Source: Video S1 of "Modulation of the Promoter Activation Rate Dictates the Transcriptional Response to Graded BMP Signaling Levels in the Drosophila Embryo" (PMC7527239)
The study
The authors film transcription of endogenous BMP target genes in living early Drosophila embryos, and use computational modelling to compare transcription kinetics between nuclei at different positions in the BMP gradient, which peaks at the dorsal midline.

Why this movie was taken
It is the basic recording for u-shaped (ush), a BMP target gene. One ush allele carries 24 MS2 stem loops in its 5′ UTR, with no other treatment. The mother supplies MCP-GFP, which binds the loops in new RNA, so a bright spot (gray) marks an active transcription site. Histone-RFP (red) marks nuclei/chromatin. Left panel: both channels; right panel: apparently the gray MCP-GFP channel alone. Dorsal view, anterior presumably left, maximum intensity projection of a confocal stack (1 µm steps, 55 µm deep), 40× objective, 20 s per time frame. Filming begins before nuclear cycle 14 and covers that cycle; such recordings run to the onset of gastrulation. No clock or scale bar is printed.

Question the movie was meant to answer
When, where and in which nuclei is ush transcribed during nuclear cycle 14, and how does the signal change over time?

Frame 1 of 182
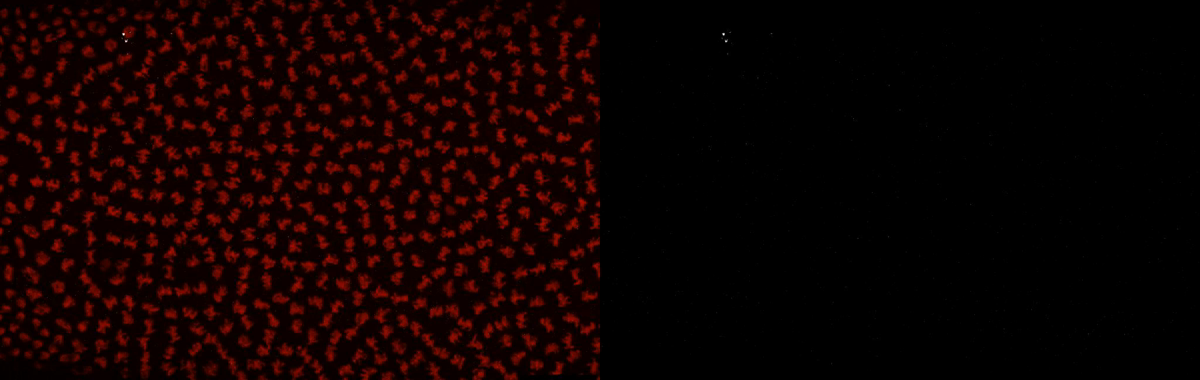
This is a syncytial Drosophila embryo seen from its dorsal side: hundreds of nuclei share one cytoplasm just under the surface, and no membranes fully enclose them yet. From earlier work, Dpp/Scw BMP ligands are shuttled toward the dorsal midline, where receptors phosphorylate Mad. pMad then enters nuclei with Medea and, alongside the activator Zelda, turns on targets such as ush, whose GATA cofactor product helps pattern the future amnioserosa and dorsal ectoderm. Here the ush allele carries MS2 loops near its 5′ end, so maternal MCP-GFP gathers on nascent RNA soon after polymerase leaves the promoter, and a spot's brightness tracks how many polymerases are on the gene. The experiment asks how a nucleus's place in the BMP gradient sets when and how strongly ush fires.

At this moment the nuclei are in mitosis, most likely the thirteenth, which leads into cycle 14. Histone-RFP shows compact, ragged chromosome clumps with protruding arms, around prometaphase to metaphase, across most of the field; a few nuclei at the presumed anterior edge are already hollow ovals entering anaphase. A few rounder, dimmer bodies may be lagging or sinking nuclei. Condensed chromatin normally halts transcription and aborts nascent transcripts, which fits the near absence of MCP-GFP spots. The two or three bright points clustered near one lateral margin are probably debris or aggregated protein rather than ush transcription.

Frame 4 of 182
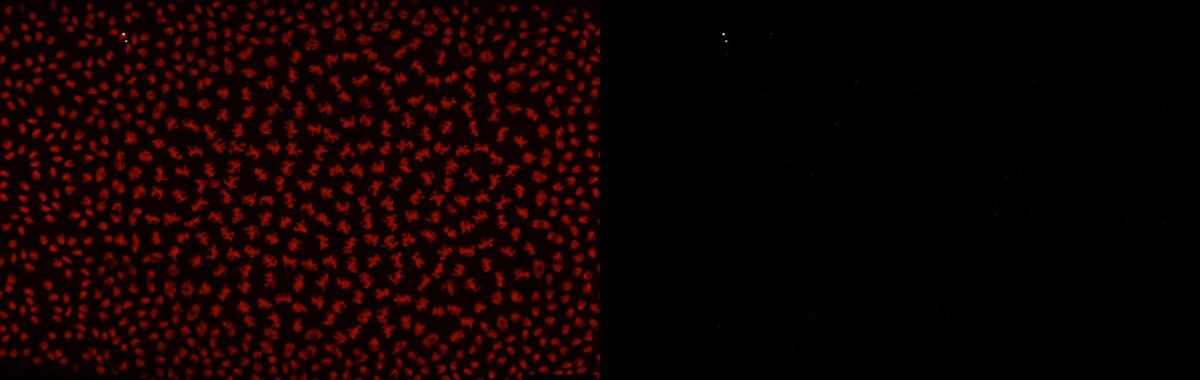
Sister chromatids are separating in a wave that starts at the embryo's ends and lateral margins and spreads inward. At the presumed anterior, ragged metaphase figures open into hollow ovals, then resolve into pairs of compact daughter sets, roughly doubling local nuclear density. This front advances about two nuclear rows per 20 s. A second front follows about 40 s later at the opposite end, while central nuclei remain in metaphase.

Anaphase itself reflects APC/C destroying securin and cyclin B, which frees separase to cut cohesin. In other syncytial embryos, such waves have been linked to Cdk1 activity coordinated through the shared cytoplasm, although a mechanical relay between nuclei has also been proposed [PMC3813724]; this movie cannot tell them apart. Nuclei that divide first should also enter cycle 14 first, a head start unrelated to BMP dose.

No ush spots have appeared. The persistent bright points stay put while neighbouring nuclei divide, which strengthens the view that they are not transcription sites.

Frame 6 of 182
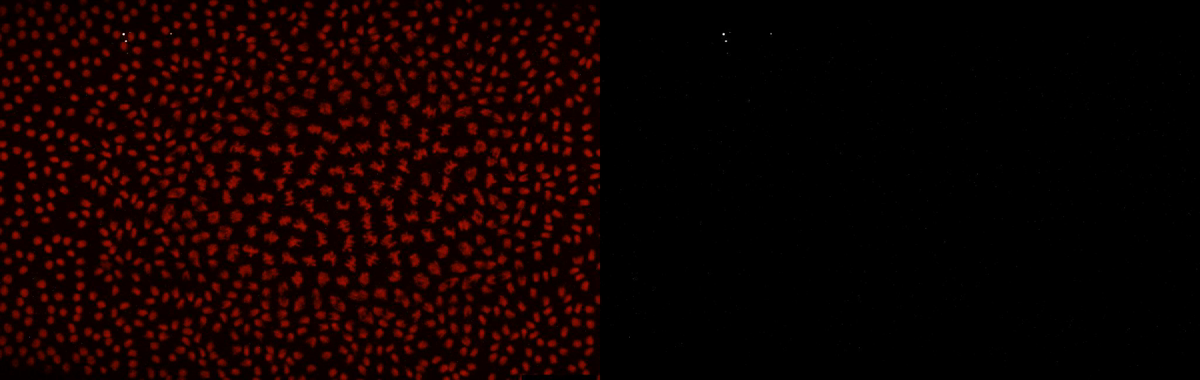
The anaphase wave is closing on the middle of the dorsal surface. Fronts from both ends and both lateral margins now surround a smaller central island of metaphase figures, having advanced only about one to two nuclear rows per 20 s. Central nuclei therefore already trail the presumed anterior end by at least 80 s and the opposite end by at least 40 s. If the dorsal midline crosses this island, some nuclei exposed to the highest BMP will enter cycle 14 last, so ush onset should be timed from each nucleus's own division.

Near the presumed anterior, daughter chromatin has moved from closely paired bars to rounder, more evenly spaced bodies. This fits late anaphase to telophase: elongating spindles probably drive sisters apart, and falling Cdk1 activity probably lets chromatin begin to relax and envelopes re-form.

No ush spots appear, even in these leading nuclei. Polymerase would still need to regain access to the promoter and make enough loop-bearing RNA to be seen.

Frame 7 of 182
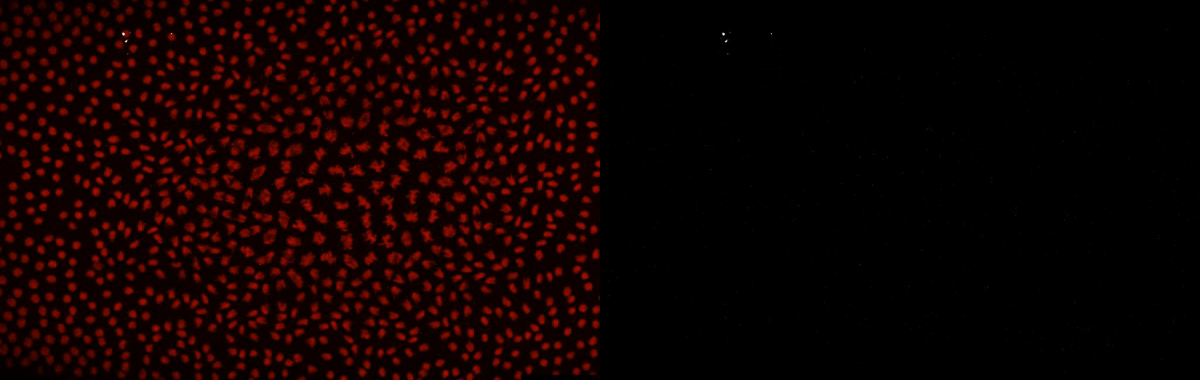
Leading nuclei are leaving mitosis while the anaphase front keeps moving inward. Near the presumed anterior, daughter chromatin is now rounder and, in the most advanced nuclei, slightly larger and softer. This fits telophase decondensation and envelope re-formation. Nuclei just behind the front are still short bars in sister pairs, and the central metaphase island is smaller.

The layer is also starting to spread from its centre. Presumed anterior nuclei shift together toward that pole by nearly one nuclear diameter in 20 s, and nuclei near the other end shift the opposite way by about half that. Because the two ends move apart, stage drift cannot explain it; the fixed bright points do not move, so they are probably not embedded in the nuclear layer. In other syncytial embryos, collective nuclear displacements follow the anaphase front [PMC3813724]; elongating anaphase spindles pushing on their neighbours probably drive them here. Nuclei must therefore be tracked individually before their position in the BMP gradient is assigned.

No ush spots appear, as expected while chromatin is only beginning to reopen.

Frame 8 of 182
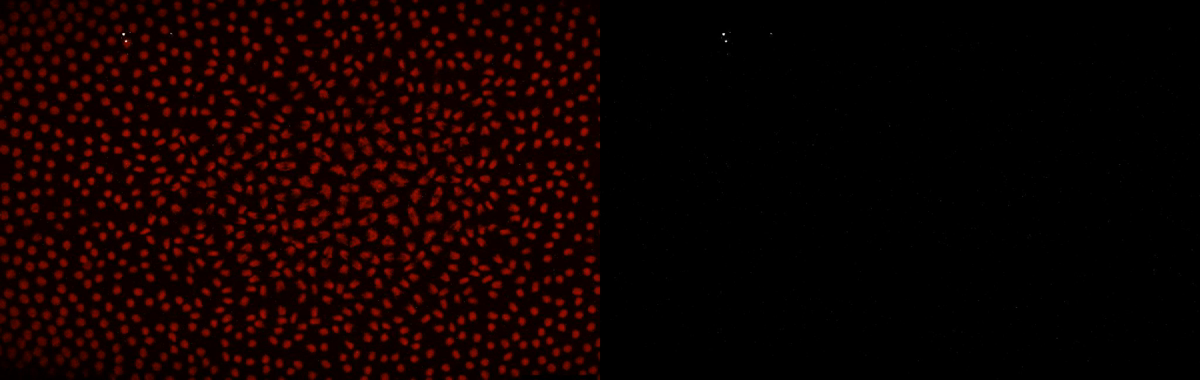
The last central nuclei have now entered anaphase, nearly together. In the previous frame they still held ragged metaphase plates; 20 s later almost all are hollow ovals or paired bars, as cohesin is cut and sisters pull apart within the plane of the surface. A patch several rows across switched in one interval, faster than the one to two rows per 20 s noted earlier. Converging fronts may account for part of this. Central nuclei may also have been close to the APC/C threshold already, with the wave reflecting graded Cdk1 timing rather than each nucleus triggering the next.

The centre trails the presumed anterior end by about two minutes and the opposite end by about 80 s. Those are the timing offsets to remove before comparing ush onset along and across the BMP gradient.

The layer keeps spreading, with both ends moving outward by about one nuclear diameter in 20 s. Nuclei toward the presumed anterior remain round and softer-edged, consistent with telophase. No ush spots appear.

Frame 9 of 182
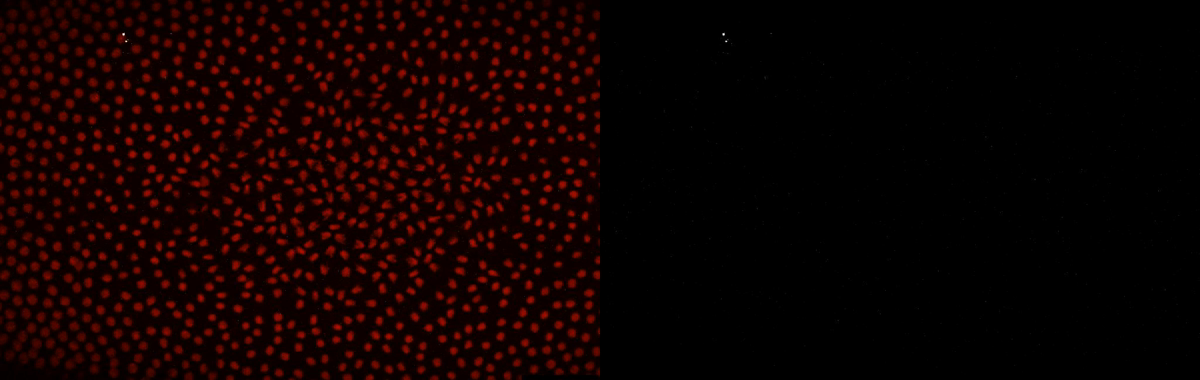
Anaphase has now reached the whole visible dorsal surface, so the last central nuclei are completing the division that opens cycle 14. The merged ovals and closely paired figures that remained in the centre have resolved into separate daughters. Many of these are wedges or small V shapes, as expected when kinetochores lead toward the spindle poles and chromosome arms trail. Nuclei nearer both ends are rounder, consistent with telophase.

As the sisters separate, the layer spreads outward in every direction. In 20 s, nuclei toward the presumed posterior move about one diameter or slightly more toward that pole, those toward the anterior move a little under one diameter the other way, and those at the lateral margins move outward by about one diameter. The centre hardly moves. This divergence is not stage drift, and it supports the idea that central anaphase spindles push on their neighbours.

No ush spots are visible. With central chromatin still compact, transcription is unlikely there yet, and these nuclei will probably regain competence last.

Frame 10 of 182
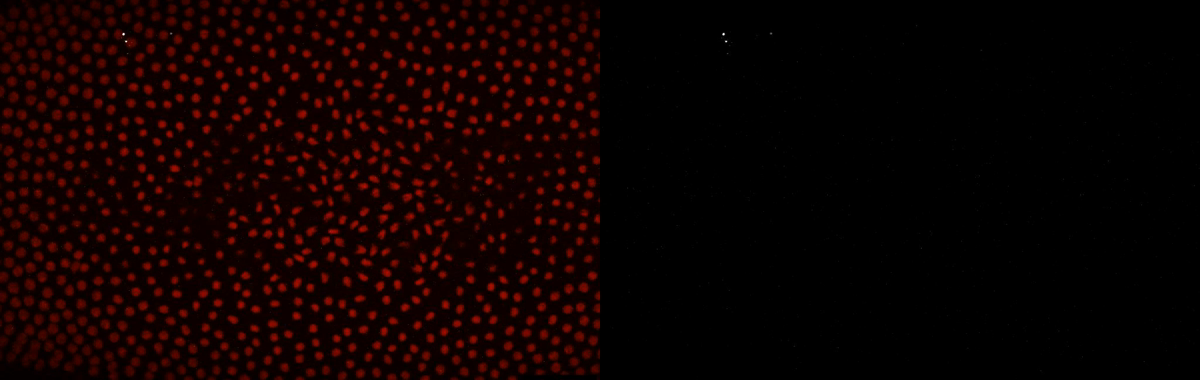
The dorsal nuclei continue to be pushed apart as the last ones finish dividing. Posterior of centre, nuclei have moved about one nuclear diameter or more toward the presumed posterior, many also veering laterally, while anterior nuclei move more slowly the other way and central nuclei least. This uneven flow has opened sparse zones on both the anterior and posterior sides of the still-crowded centre. Elongating anaphase spindles probably still drive it, perhaps with cortical flow contributing. Several nuclei in these zones have also become smaller and dimmer. Because this is a maximum projection, they have not simply left one focal plane; they may lie deeper, where scattering weakens Histone-RFP.

Central daughters are less often V-shaped, suggesting that chromosome arms are catching up with their kinetochores. Posterior daughters are rounder, as expected in telophase.

No convincing ush spots appear. A point near the fixed bright particles has brightened, but it is isolated and keeps its place, so it is probably another particle.

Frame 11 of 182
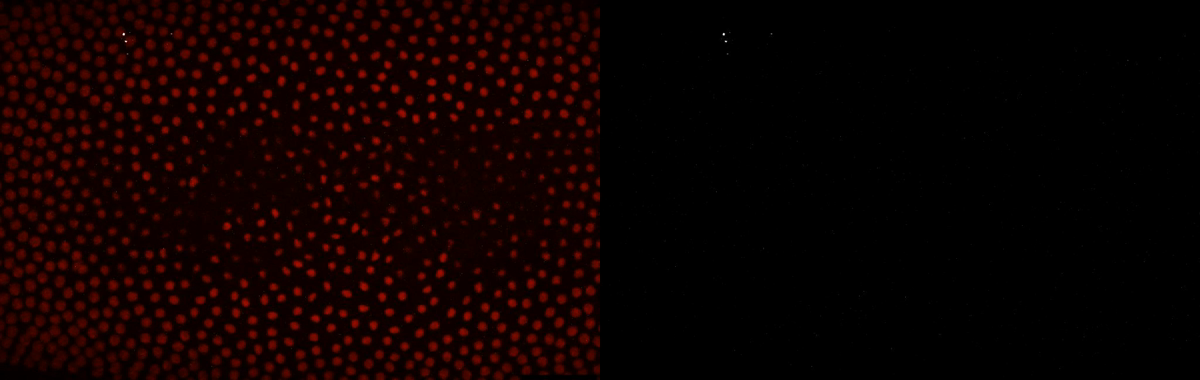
The late central nuclei are now finishing anaphase and entering telophase: the wedges and V shapes of 20 s ago have mostly become compact ovals, as chromosome arms join their kinetochores. The layer still spreads away from the dorsal crest, with many nuclei shifting about half to one diameter laterally and posterior nuclei up to one diameter toward their pole, so spindle elongation or cortical flow is probably still acting there. At the presumed anterior edge, which divided first, the outward movement has stopped.

The two sparse zones have merged into a band along the crest, where many nuclei have become small and faint while lateral neighbours stay bright. Decondensation should enlarge nuclei, so it does not explain this. Neighbouring nuclei fade together, which argues against scattered loss of defective ones. They may have sunk, as I suggested earlier, but I overlooked that nuclei at the crest could have risen above the top of the imaged stack. Either way, weak ush spots could be missed there until these nuclei reappear.

No ush spots are visible, consistent with chromatin that is still compact.

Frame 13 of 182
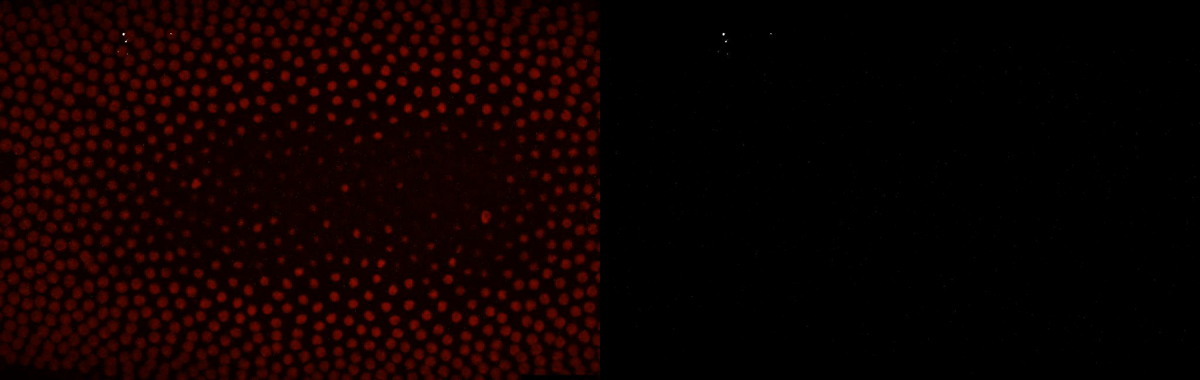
The nuclei beside the crest are settling into early cycle 14. They have become larger, rounder and softer-edged as chromatin decondenses and, presumably, re-formed envelopes import protein. The outward flow is ending, and it ends where it began: anterior nuclei, which divided first, have already turned back toward the centre by about half a diameter in the last 20 s, while posterior and lateral nuclei have nearly stopped. That order fits a push from anaphase spindles that disassemble first at the anterior.

Along the crest, nuclei have faded into a long ellipse, shrinking and dimming progressively from its margin inward. The ellipse looks like a contour of the embryo's curved top, so I now favour the cap rising above the imaged stack, leaving only the undersides of nuclei in view, over the sinking suggested earlier. The few nuclei still bright inside it would then be deeper than their neighbours. One large, ring-like body toward the presumed posterior may be a nucleus dropping from the cortex after faulty division, or a yolk nucleus.

No ush spots are visible. Lateral absence may be real, but silence near the BMP peak cannot be judged while those nuclei are poorly captured.

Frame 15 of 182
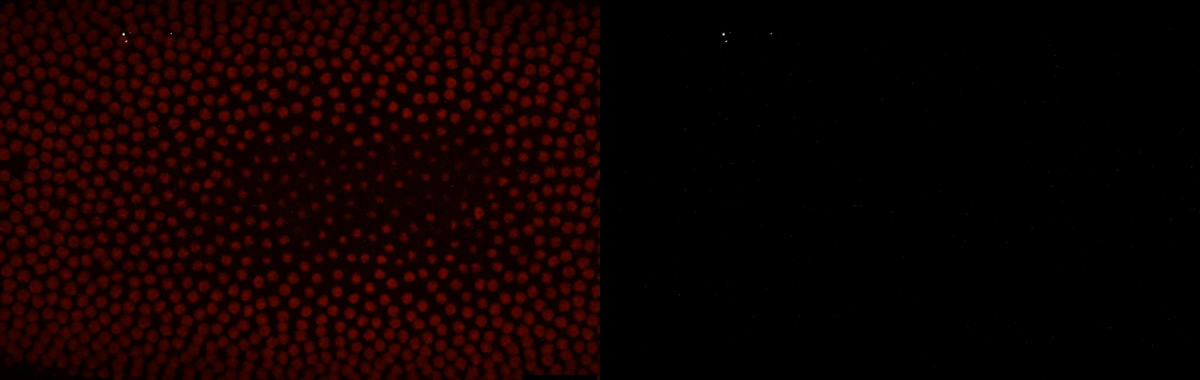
The whole nuclear layer is now recoiling: the return that began at the anterior has spread, and nuclei from both ends and both lateral sides flow back toward the dorsal centre. Nuclei near both ends travel about one diameter inward over 40 s, the posterior ones faster in the second half, and lateral nuclei return by slightly less, while central nuclei hardly move. In other syncytial embryos, collective displacements follow the anaphase front through an elastic cytoskeleton [PMC3813724]; a push from spindles followed by elastic pull-back of the actin-rich cortex is probably what happens here.

Nuclei also reappear from the margin of the dim ellipse inward. This argues against their loss and fits the crest settling back into the imaged stack. The ring-like body moves with its neighbours, so it is probably still coupled to the cortical layer, which makes a free yolk nucleus less likely.

Outside the ellipse, nuclei swell and their Histone-RFP becomes more diffuse as interphase chromatin opens. No convincing ush spots accompany this yet, though central nuclei remain poorly captured.

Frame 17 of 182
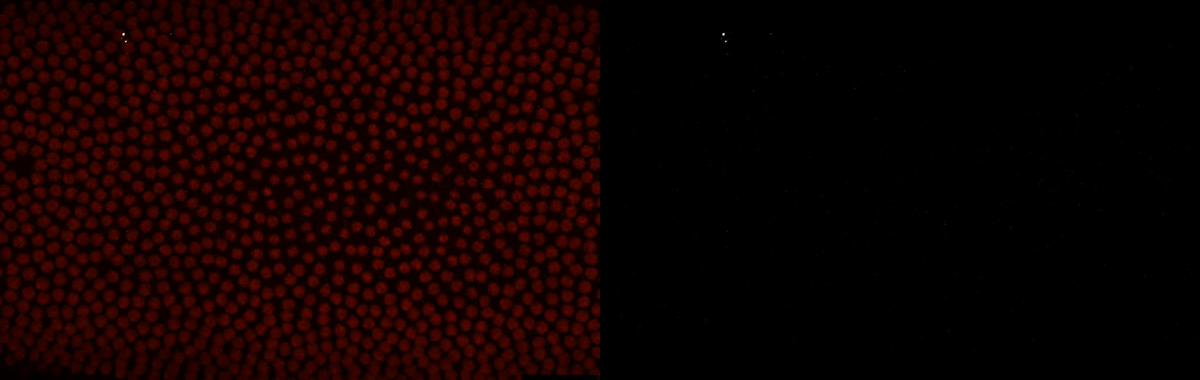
The recoil continues and is bringing the late-dividing nuclei of the crest back into view. Nuclei converge from both lateral margins by about three quarters to one diameter in 40 s, both ends close in as well, and the ring-like body moves slightly more than one diameter anteriorly with its posterior neighbours. Central nuclei hardly move, so the layer is closing toward its centre, as expected if a stretched actin-rich cortex is probably relaxing.

The dim ellipse has filled with recognisable nuclei at nearly their original places. This argues against mass nuclear loss and further supports the crest settling back into the stack. Crest nuclei remain smaller than lateral ones, either because they began decondensing later or because their tops are still cut off.

No convincing ush spots appear; faint MCP-GFP specks do not persist between frames. Silence near the presumed BMP peak is now somewhat more informative, and fits ush waiting for both promoter reactivation and a BMP signal that, in other embryos, is broad and weak early in cycle 14 and intensifies at the midline some 20–30 minutes later [PMC11381920].

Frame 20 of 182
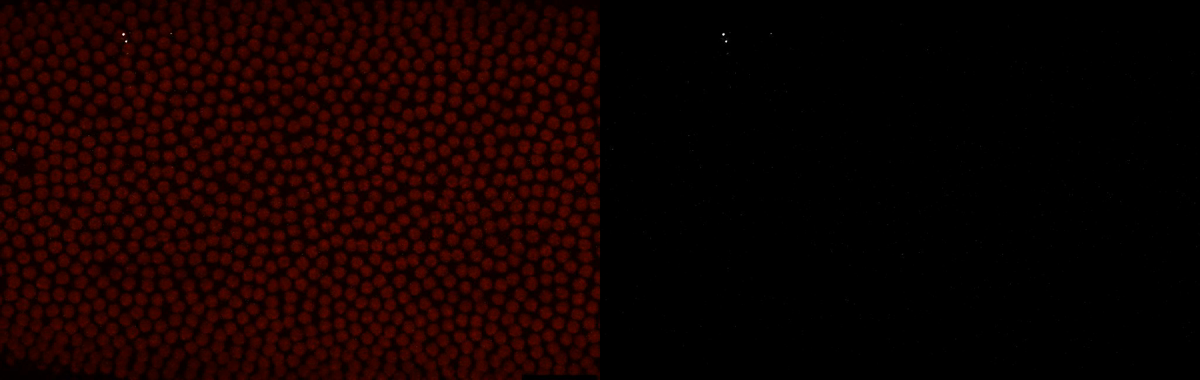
The crest nuclei are catching up with their neighbours in early cycle 14. Over 60 s they swell, and their Histone-RFP spreads into a more even, dimmer fill, as expected when chromatin decondenses and re-formed envelopes import protein. The former dim ellipse is now almost fully populated, and only some crest nuclei remain smaller or brighter. These probably began decondensing later, an explanation that gains weight now that the crest is well captured.

The recoil is ending. Lateral nuclei move inward by about a quarter to half a diameter in the first 20 s, then much less, so the stretched cortex has probably nearly relaxed. The ring-like body also stops, and its ring fades into a small, dim oval; it may be sinking, but its fate is unclear.

No persistent ush spots appear, only the fixed bright particles. About four minutes after central anaphase, this silence is more credible near the presumed BMP peak, and probably reflects promoters not yet firing detectably.

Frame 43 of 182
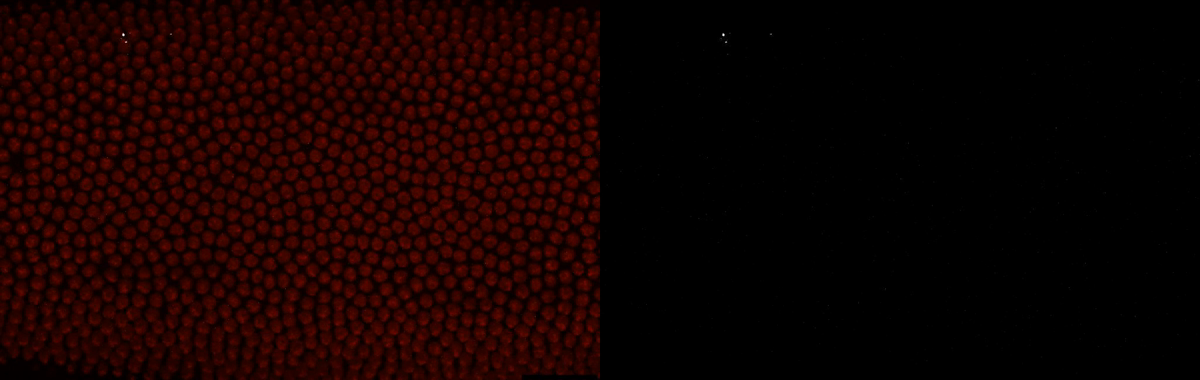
The dorsal nuclei have settled into early interphase of cycle 14, and ush is still silent. Over nearly eight minutes, crest nuclei come to match their neighbours in size, supporting a brief lag in decondensation. The recoil has overshot slightly: both ends creep back outward by about half a nuclear diameter while spacing evens out. Movement then is slow, so cytoskeletal anchoring is probably holding the nuclei in place.

Within nuclei, Histone-RFP becomes less even: brighter patches emerge gradually and are clearest at the end. This probably reflects heterochromatin clustering into a chromocentre; in other embryos, satellite DNA becomes compact and late-replicating in this cycle.

No persistent spots join the fixed bright particles, even eleven to twelve minutes after central anaphase. A division offset of at most about two minutes cannot explain this, nor can poor crest capture. In other live reporters, early Zelda-dependent genes can fire within minutes of mitosis, so ush is probably waiting for sufficient pMad rather than for general promoter reactivation.

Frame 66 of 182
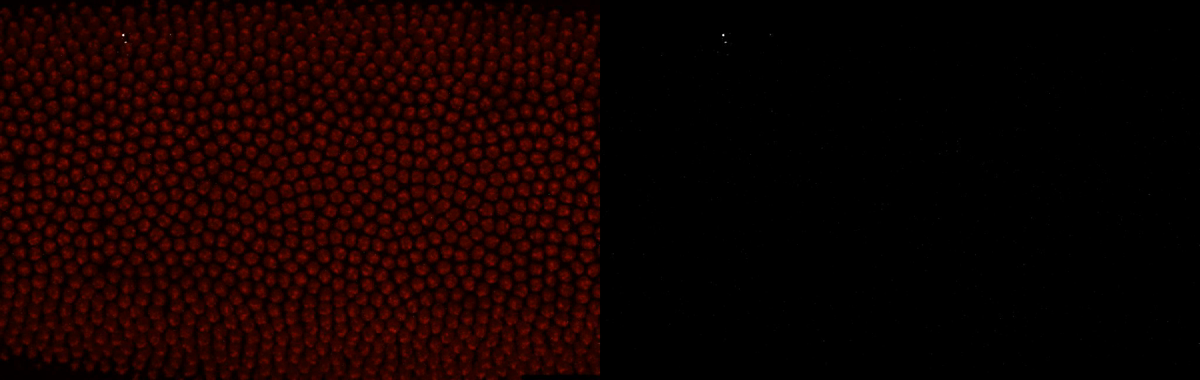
The dorsal nuclei are reorganising for cellularisation while ush stays silent. Over nearly eight minutes they keep the same neighbours and barely move, but nuclei on the crest become very slightly narrower, and those toward the lateral margins, seen obliquely, look longer. Both views fit nuclei starting to lengthen from apex to base; in other embryos, microtubule baskets drive this as membrane grows down between nuclei. Membranes are unlabelled here, so that link is inferred.

Histone-RFP patches sharpen gradually in most nuclei, which strengthens the reading of heterochromatin gathering into chromocentres during a long interphase.

MCP-GFP specks flicker without persisting; only the fixed bright particles remain. About 19 minutes after central anaphase, no band of ush activity marks the presumed BMP peak. Insufficient pMad remains the likeliest cause, but I favoured it too firmly earlier: this movie reports neither pMad nor another active gene, so slow ush promoter activation is also possible.

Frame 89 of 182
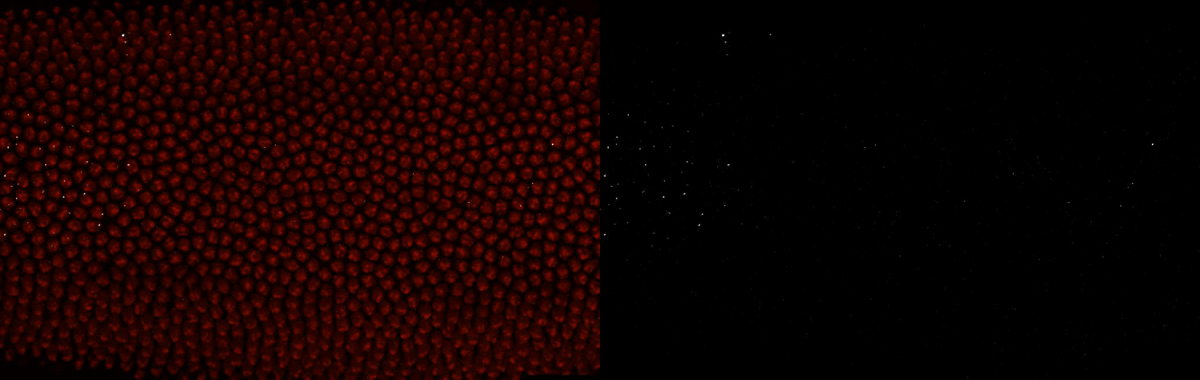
The dorsal nuclei have begun transcribing ush, about 22–23 minutes after central anaphase. A few faint MCP-GFP spots appear in nuclei near the presumed anterior, straddling the crest. Over the next four minutes they increase to dozens, and many brighten as more polymerases presumably load onto the gene. Active nuclei generally show one spot, as expected with one tagged allele. Unequal brightness and silent neighbours point to nuclei switching on individually, probably because promoter activation is stochastic.

A few nuclei near the presumed posterior follow, while only sparse, weak spots dot the crest between; lateral nuclei remain largely silent. This position along the crest fits a need for high pMad, but the anterior lead implies another axial influence, perhaps uneven BMP signalling or an anterior co-activator. Anterior nuclei also divided about two minutes before central ones, which can account for only part of their lead of roughly four to five minutes. The slight lead of posterior over central nuclei is no longer than their 80 s head start in division, so it needs no separate cause.

A uniformly slow ush promoter, which I left open earlier, cannot by itself explain the anterior lead, although slow promoter steps may still contribute to the delay.

